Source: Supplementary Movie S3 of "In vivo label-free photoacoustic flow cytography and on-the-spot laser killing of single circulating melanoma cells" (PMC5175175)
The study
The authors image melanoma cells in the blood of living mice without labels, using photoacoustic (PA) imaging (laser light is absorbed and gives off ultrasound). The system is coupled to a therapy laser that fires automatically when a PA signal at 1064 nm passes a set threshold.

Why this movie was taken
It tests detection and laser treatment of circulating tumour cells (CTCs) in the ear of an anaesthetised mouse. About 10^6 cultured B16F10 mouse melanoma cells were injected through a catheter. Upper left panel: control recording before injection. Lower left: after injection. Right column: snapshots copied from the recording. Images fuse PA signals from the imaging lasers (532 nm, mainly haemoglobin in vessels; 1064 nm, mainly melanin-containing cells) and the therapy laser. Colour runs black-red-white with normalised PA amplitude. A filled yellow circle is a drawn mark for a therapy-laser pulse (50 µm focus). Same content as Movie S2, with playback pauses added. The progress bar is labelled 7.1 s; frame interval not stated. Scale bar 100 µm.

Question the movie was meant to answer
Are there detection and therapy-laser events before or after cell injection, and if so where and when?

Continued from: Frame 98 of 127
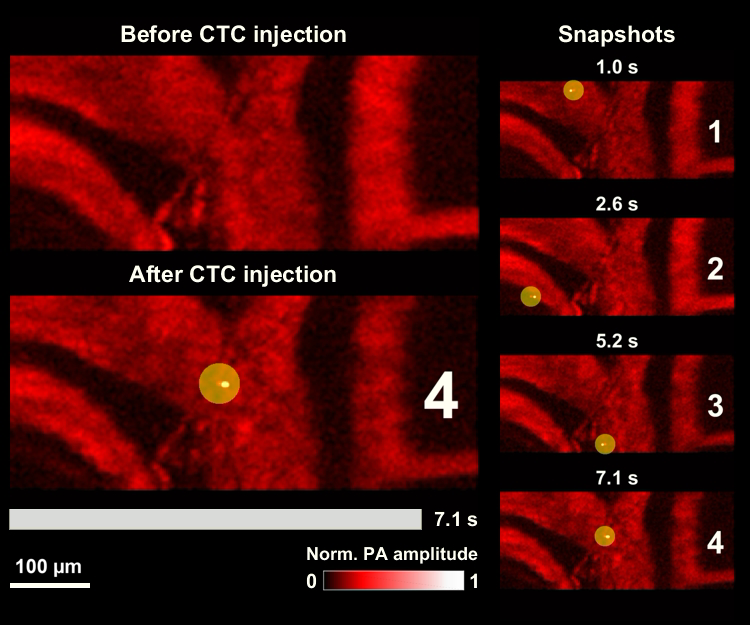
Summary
Ear vessels are visible because haemoglobin in red cells absorbs the 532 nm pulses. Melanin absorbs 1064 nm light far better than haemoglobin does, so a pigmented melanoma cell in the blood can exceed the detection threshold and fire the therapy laser. Before injection, blood perfused the vessels for 7.1 s without a detection. After injection, compact spots appeared as the laser fired at 1.0 s in the wide branch, 2.6 s beside the oblique vessel, 5.2 s near the broad vessel's side wall and 7.1 s at the junction. In each pair, the weaker spot at the focus centre is probably the cell's triggering melanin signal and the near-maximal one, 7 to 10 µm away, its response to the therapy pulse. At the first three sites the strong spot was gone 0.1 s later and the weaker one 0.2 s later, its one-frame persistence explained by averaging of two scans; the recording ended on the fourth. Brief signals at separate sites fit rare cells carried by blood. Red cells still filled the treated vessels afterwards, with no evident clot or large bleed. Cell death was not shown, because an intact cell passing on undetected would look the same.

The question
The movie clearly answers where and when events occurred: none before injection and four after, at 1.0, 2.6, 5.2 and 7.1 s (frames 10, 35, 70 and 98). The sites were the wide branch, just outside the oblique vessel's lower margin, the broad vessel near the short narrow segments, and the junction. The final frame holds all four snapshots beside a silent control. Injected cells are the likely trigger: the control excerpt is brief, but the authors report a full 20-minute control without a signal as strong as a melanoma cell's. Triggers are a minimum count, because cells can pass between scans. Treatment efficacy is not answered; the marks record laser firing, and frames 21, 46 and 81 show disappearance, not killing.

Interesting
1. After the first three pulses, no displaced melanin spot was seen elsewhere in the field. In the authors' companion recording, untreated cells drift at about 0.2 to 0.3 mm/s and can be picked up again along an ear artery or vein, so an intact cell at that speed should have stayed in this field for a while. Destruction is a plausible reason. Low to moderate confidence, because untreated cells also drop out of detection for several scans and flow here was not measured. Test by running the same vessels with the therapy laser off and counting reappearances.

2. The second trigger lay about 10 µm outside the oblique vessel's haemoglobin-filled margin. The melanoma cell may have been in an unseen small vessel, or near a wall that was out of focus. Low confidence from one event, and tissue motion could offset it. Test by labelling endothelium and mapping the positions of many cells, with the therapy laser off.

3. After injection, haemoglobin signal fell abruptly by about a quarter at 4.1 to 4.2 s in the untreated straight vessel, its side branch and the short narrow segments, and recovered little; the junction turned mottled at the same step. Red-cell supply may have varied, perhaps through vasomotion or upstream cell lodging, but the tissue had moved 1 to 2 µm and other vessels kept their signal, so a focus change is likelier. Test with depth stacks, flow-speed measurements, breathing records and a vehicle-injected control.

